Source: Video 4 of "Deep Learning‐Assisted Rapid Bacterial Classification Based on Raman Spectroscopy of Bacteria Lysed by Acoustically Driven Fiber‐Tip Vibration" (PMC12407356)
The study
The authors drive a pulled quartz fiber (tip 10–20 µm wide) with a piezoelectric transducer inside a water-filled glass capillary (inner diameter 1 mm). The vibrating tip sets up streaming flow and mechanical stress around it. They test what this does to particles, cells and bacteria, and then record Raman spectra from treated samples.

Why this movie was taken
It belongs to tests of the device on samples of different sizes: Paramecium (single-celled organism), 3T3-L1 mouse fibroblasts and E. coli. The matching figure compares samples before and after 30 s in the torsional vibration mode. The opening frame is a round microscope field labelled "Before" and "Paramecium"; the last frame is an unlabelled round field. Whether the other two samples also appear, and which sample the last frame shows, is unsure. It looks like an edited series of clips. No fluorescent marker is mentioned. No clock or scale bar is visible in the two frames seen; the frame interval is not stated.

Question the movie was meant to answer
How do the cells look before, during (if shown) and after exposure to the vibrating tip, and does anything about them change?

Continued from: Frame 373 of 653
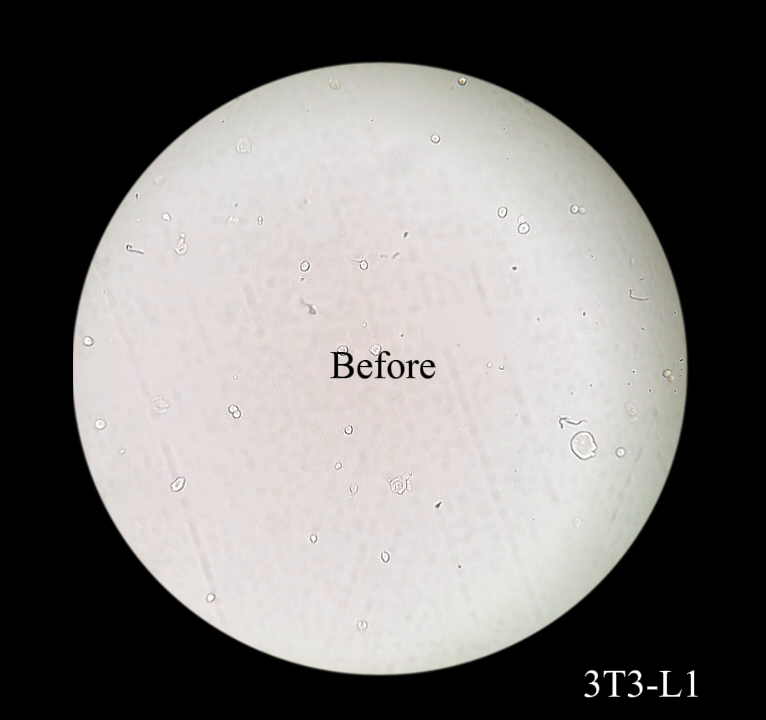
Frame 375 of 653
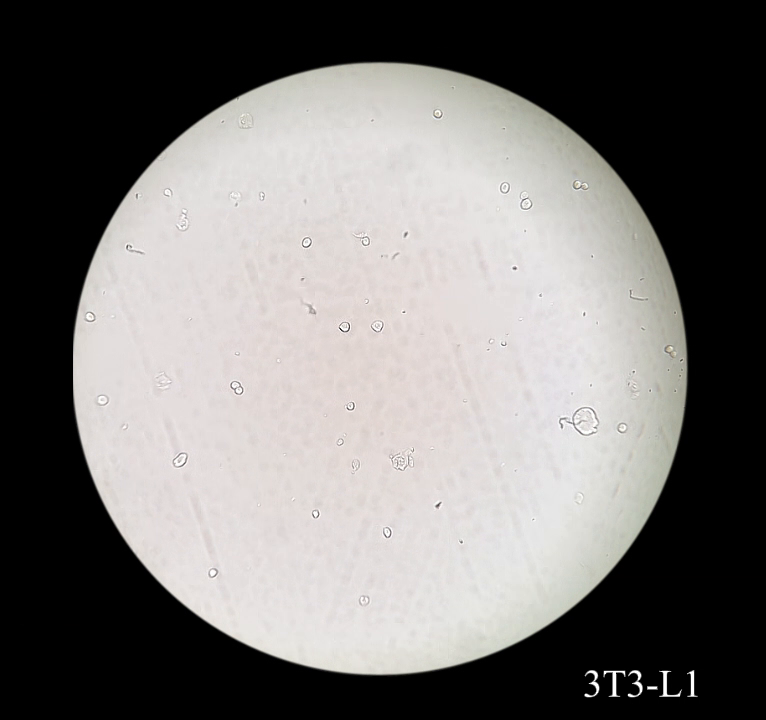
The 3T3-L1 cells remain passive and structurally unchanged, carried a little further by the same stage pan. Every cell shifts by about two cell widths in the same direction, and touching pairs, the tailed cell and the ragged granular body keep their form and spacing, so neither crawling nor streaming is at work. The "Before" label has gone, but this is the same untreated population. Two cells it partly hid now show closed, slightly angular rims, so their membranes are probably intact.

The large smooth body has not grown a tail or an internal fold: it has slid beneath a hooked thread fixed in the optics. Its broad outline and notched edge persist, which still fits a swollen cell or a bubble.

Fine granules between the cells are easier to see, probably because the image is sharper rather than because cells have just shed them. Some may be pre-existing cell debris, so the untreated background is not perfectly clean.

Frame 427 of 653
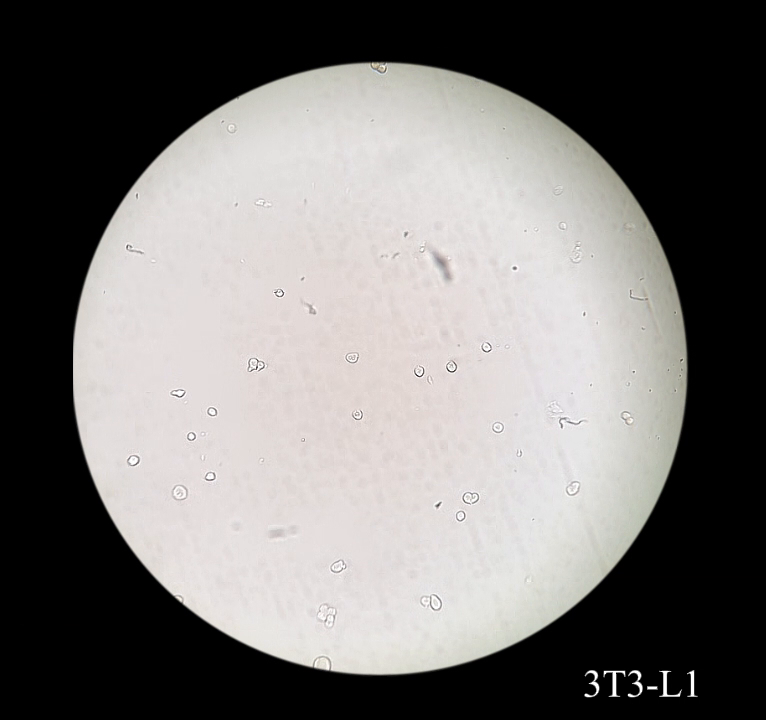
The 3T3-L1 fibroblasts still show no activity of their own: after a near standstill the stage pans twice more, bringing more of the same untreated population into view. A trio of round cells and a two-lobed cell with its small neighbour cross much of the field with their spacing and outlines unchanged, so neither crawling nor flow is separating them.

The new area holds mostly closed, rounded cells, as expected if cortical tension shapes them after detachment. It also holds tight clusters of three or four cells. Division alone would more readily give pairs, so these clusters probably reflect incomplete dissociation or re-adhesion through cadherins. Some two-lobed bodies with a dividing line could still be late cytokinesis. Clustering is therefore part of the baseline, and contacts might make neighbours respond differently to shear.

Cell rims fade only while the stage moves fast and sharpen each time it slows, so this is motion blur rather than lysis and recovery. The large smooth body leaves with the pan while the hooked thread stays, confirming that they are separate.

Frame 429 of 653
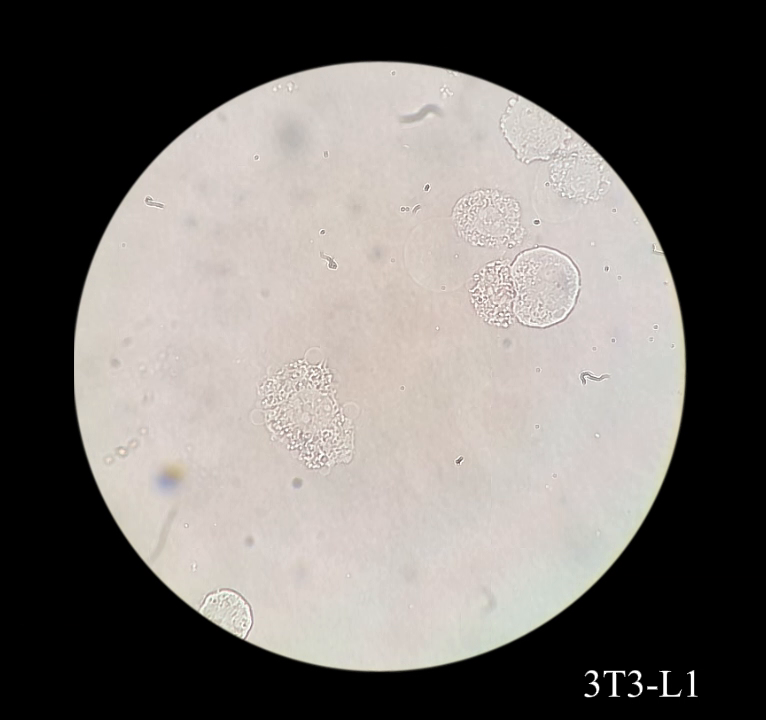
The 3T3-L1 cells here look injured, though whether the vibrating tip caused it cannot yet be told. The movie cuts abruptly to a field with no "Before" or "After" label, so these could be treated cells or a closer look at untreated ones. The dirt in the optics keeps its size while the cells appear several times wider, so most of the size increase is probably magnification, not swelling.

Several cells have ragged, granular margins instead of a closed rim, with granules ringing a paler centre that is probably the nucleus. The granules could be mitochondria, vesicles or lipid droplets. Faint, clear spheres border the large ragged body, and bigger ones lie beside other cells. They are probably blebs: in other work, pressure lifts membrane off a weakened actomyosin cortex, and the pocket fills with organelle-poor cytosol.

One cell keeps a smooth, continuous rim, with granules crowded to one side and a clear zone opposite, perhaps through swelling or a large bleb. Membrane integrity thus varies between neighbours.

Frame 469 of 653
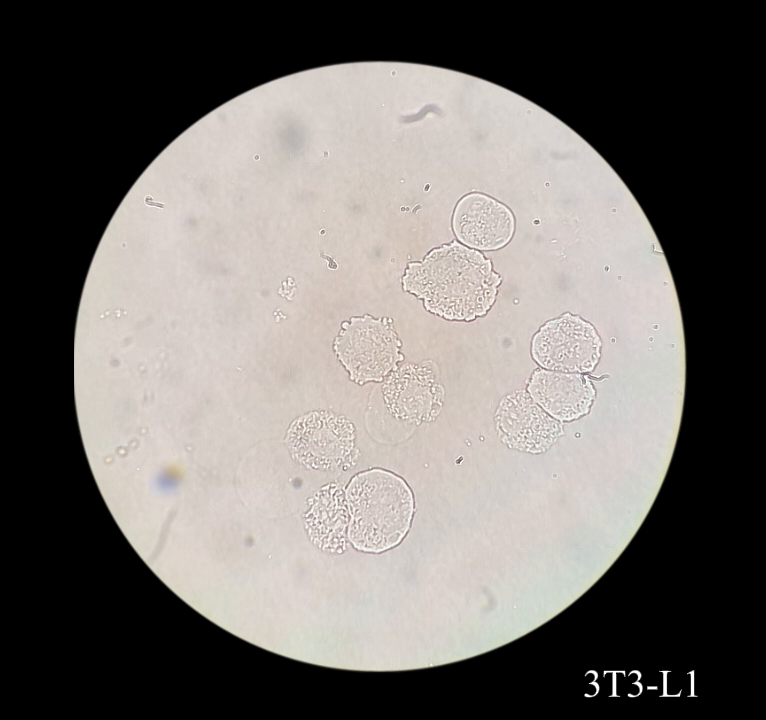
The 3T3-L1 cells span a range from intact to badly compromised, and the injured ones do not visibly worsen. A fast stage pan, which briefly smears the cells out, brings the same cluster fully into view with its spacing and shapes unchanged. The 20 µm bar puts most cells at about 16–26 µm, so higher magnification explains their apparent size without swelling.

The small round cell and two of the touching trio have closed rims. Correction: a cell I counted as ragged now shows a continuous but knobbly rim, probably small blebs or folds of excess membrane over a contracting cortex. Its neighbours are rimless and granular, and pale spheres about 13–20 µm wide lie beside two of them, probably large blebs filled with cytosol. Live blebs often grow and retract within about a minute in other work; these hold still, though a frozen image would too.

No label marks this field as treated, and the "Before" Paramecium clip also carried a scale bar, so this is probably untreated damage, perhaps from detachment.

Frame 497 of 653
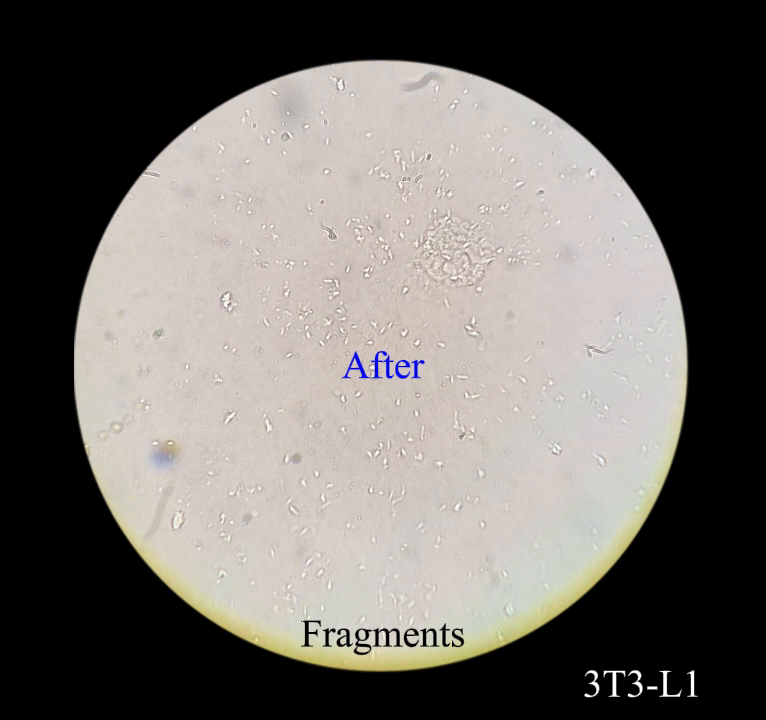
Treatment has probably broken the 3T3-L1 fibroblasts apart. After a cut, the "After" field has no closed cell rims, only many small refractile pieces and one granular, rimless mass. At the previous magnification, most pieces would be about 1–5 µm long, far smaller than a whole cell. They could be resealed membrane vesicles, organelles or cytoskeletal scraps. Many, however, are short rods about 2 µm long and under 1 µm wide, the size of bacteria, so stray microbes cannot be ruled out. The mass is about 20 µm wide, so it could be one lysed cell held together by nucleus and cytoskeleton, or aggregated debris. It also resembles the granular, rimless cells already present before treatment.

In other work, calcium entry triggers lysosome exocytosis and membrane patching, but that mends only limited tears. Shear across a whole cell with a thin cortex probably overwhelmed it; the rupture itself is not shown.

The pieces streak together during a stage pan, then hold their arrangement, with no sign of activity or regrouping. The late "After" label supports treating the previous field as untreated. Its blebbed, granular cells may already have been fragile, so handling damage could contribute.

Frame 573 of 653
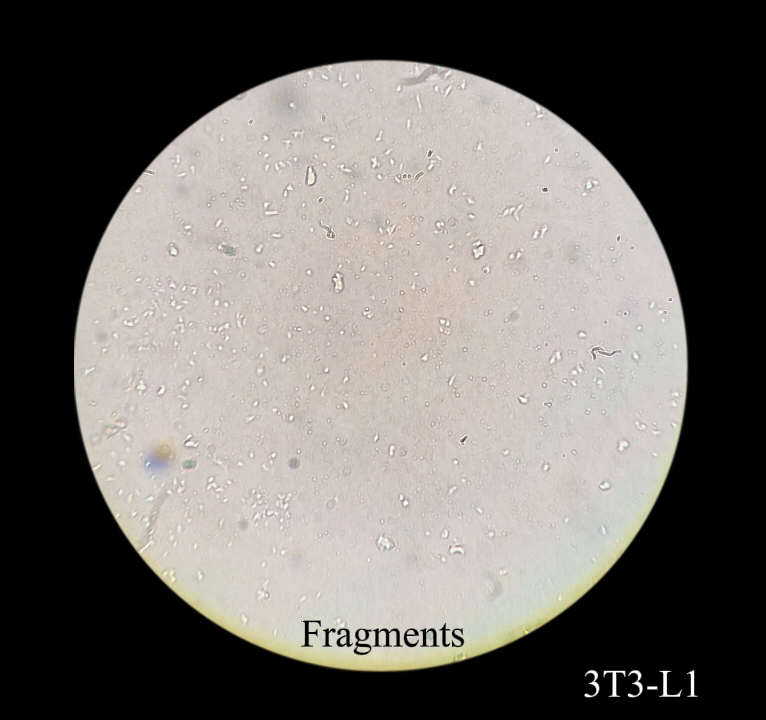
The 3T3-L1 breakdown extends well beyond the first treated view. As the stage pans in steps, the granular mass leaves the field and no closed, cell-sized body replaces it. Only one such mass has appeared, so most cells here were probably reduced to small pieces, although intact cells may have been lost or lie elsewhere.

The fragments are stable and carried passively. A narrow, dark-rimmed piece about 5 µm long keeps its form through the pan, and once the stage stops, its neighbours hold their spacing too. None rounds up, spreads or regroups.

Their shapes refine the earlier suggestion of resealed vesicles: free membrane closes into spheres, so only the many fine round granules fit well, and lipid droplets could look similar in this preadipocyte line. The angular and rod-like pieces could be cytoskeletal or nuclear scraps, but also crystals, chips of quartz or stray bacteria. A couple of bodies 2–3 µm across carry pigment, which fibroblasts lack, so at least these are probably foreign, perhaps small algae or dust. "Fragments" therefore does not mean that every piece came from a fibroblast. Some pieces lie in loose patches, perhaps the remains of single cells, but settling could also group them.

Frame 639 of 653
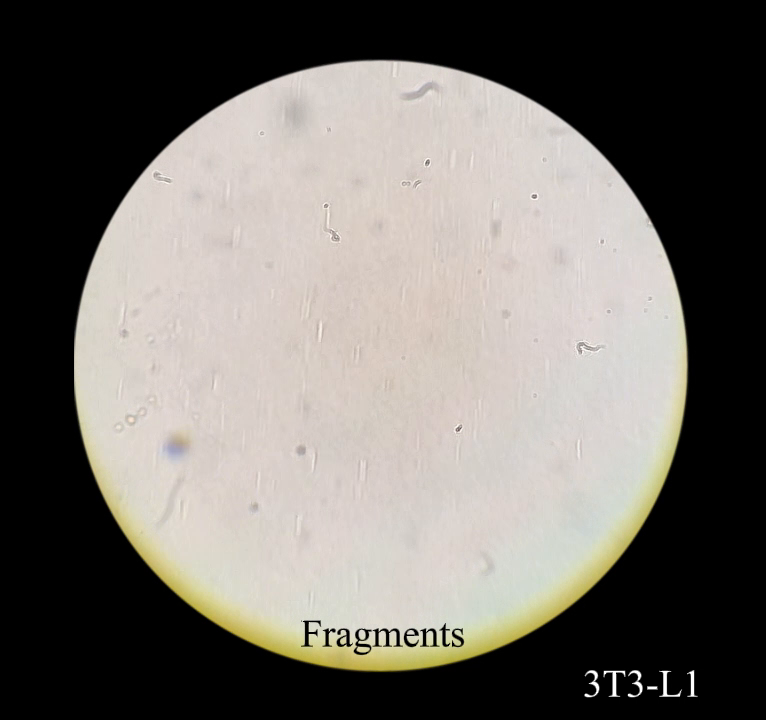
The 3T3-L1 remains stay broken and passive, and one of the newly visible pieces is more organised than the rest. As the stage pans sideways and then along the other axis, a round granular body with a pale rim enters beside an irregular string of debris. It is only about 6 µm wide by the earlier scale, too small for a whole fibroblast. It could be a cell fragment whose membrane resealed around some cytoplasm, a shrunken nucleus, or a clump of granules. It keeps its form and its distance from the string, with no blebbing or spreading. A small, smooth sphere nearby is also stable, fitting a vesicle or lipid droplet.

The loose patch seen earlier crosses the field with its spacing kept, so its pieces have probably settled or stuck together. The few pigmented bodies travel with them, again passively.

The last frame shows pieces smeared by a fast pan while the camera refocuses. The pan runs on without a cut, so the sparse look is blur over the same sample, not fragments dissolving. No intact cell is recognisable.

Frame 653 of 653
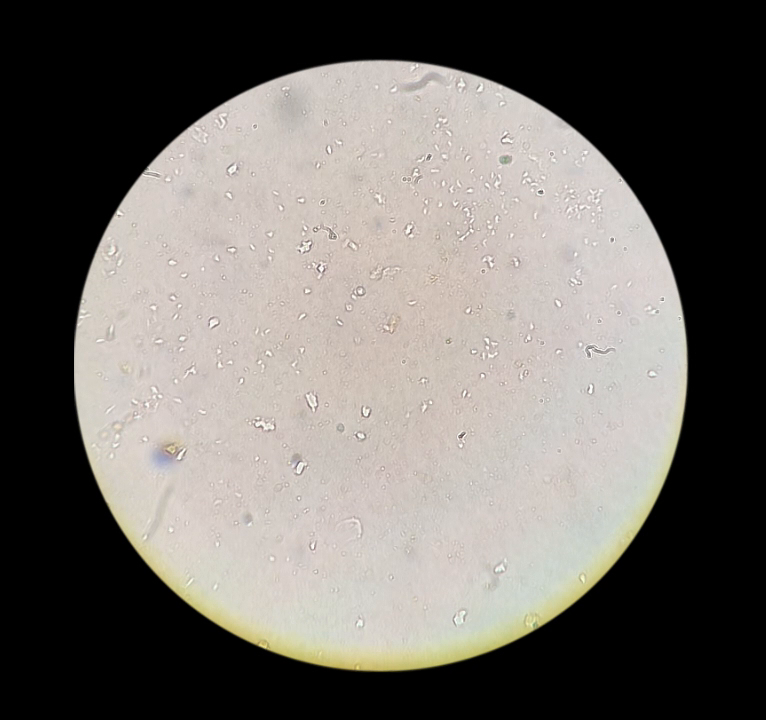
The 3T3-L1 fibroblasts end the movie as scattered remains, with no intact cell in view. As the pan slows and stops, the field is crowded with angular pieces, rods, fine granules and loose patches, all keeping their shape and spacing to the last frame. The "Fragments" and 3T3-L1 labels disappear over an unchanged arrangement, so the final unlabelled field is still the treated fibroblast sample.

A thin, pale crescent lies among the pieces, perhaps a collapsed membrane sheet or the edge of a lysed cell. The patches probably mark where single cells settled or broke up. A pigmented body about 2–3 µm across is still present, a reminder that some of this material is probably foreign.

Paramecium, with its pellicle, and the thin-cortexed fibroblasts thus both give way to fragments after treatment, so shear probably exceeded both membrane repair and cortical strength. Rupture itself was never filmed, no matched untreated timeline is shown, and E. coli does not appear in this movie.

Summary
Paramecium swims with thousands of cilia anchored in a stiff pellicle, and calcium entry is known to reverse their beat. Before treatment (frames 47–209), two intact cells about 200 µm long swim, back up, pivot and restart in avoiding-type reactions, so excitability, ciliary control and pellicle all appear to work. After the cut (frame 215), only motionless pieces remain. A second fragment field (265–305) includes one ragged, cell-length body, probably a torn cell whose cortex partly held.

3T3-L1 fibroblasts have no pellicle, only a thin actomyosin cortex under the membrane. Untreated cells (329–469) are mostly round with closed rims, as expected after detachment. At higher magnification (429–469), some are granular, rimless or bordered by pale spheres, probably blebs. After the next cut (475–653), one granular mass and many small, passive pieces are left, some of them probably not from fibroblasts. Shear near the tip probably exceeded cortical strength and membrane repair, letting cytoplasm escape, but rupture itself is never shown.

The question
The movie answers partly. Before treatment, Paramecium are whole and actively swimming (frames 47–209) and most fibroblasts are rounded with closed rims (329–427), although some already look damaged (429–469). Afterwards, both samples show inert fragments (215–319 and 475–653), and no clearly intact cell is seen. The before-and-after contrast is clear, strongest for Paramecium because motility is lost along with shape.

What happens during exposure is not shown. The opening title calls the treatment lysis, which is the authors' reading. Fields differ, no untreated sample is followed for the same time, and no viability dye is used, so neither the cause nor the fraction destroyed can be established. E. coli does not appear in this movie.

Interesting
1. Two distant untreated Paramecium back up about eight frames apart (by frame 183), for similar times and distances, yet one turns about 150° and the other about 30°. In other work, backing time and turning angle are only weakly related and reversals also arise spontaneously (PMC9946239), so coincidence is plausible; a shared vibration or light change is the alternative. Confidence in a shared trigger is low. Test: score reversals in many cells against controlled taps and light steps, with calcium imaging.

2. Some Paramecium material survives as one cell-length, ragged body among small scraps (265–305). The epiplasm, which helps the cell resist deformation (PMC2709106), may outlast the membrane, leaving a shell; a clump is possible. Confidence is moderate to low. Test: stain tubulin, membrane and DNA after graded exposures.

3. Some untreated fibroblasts have pale spheres up to about 20 µm wide beside them (429–469), suggesting membrane–cortex detachment before treatment and perhaps a fragile subgroup. Many treated pieces are angular or are rods about 2 µm long, and a few 2–3 µm bodies carry pigment that fibroblasts lack (475–653), so crystals, quartz chips or microbes may be mixed with cell scraps. Confidence is moderate for pre-existing damage and for some foreign material, low for the identity of any piece. Test: follow dye-labelled single cells through treatment alongside cell-free and sham controls, then stain fragments for membrane, actin, and mouse and bacterial DNA.

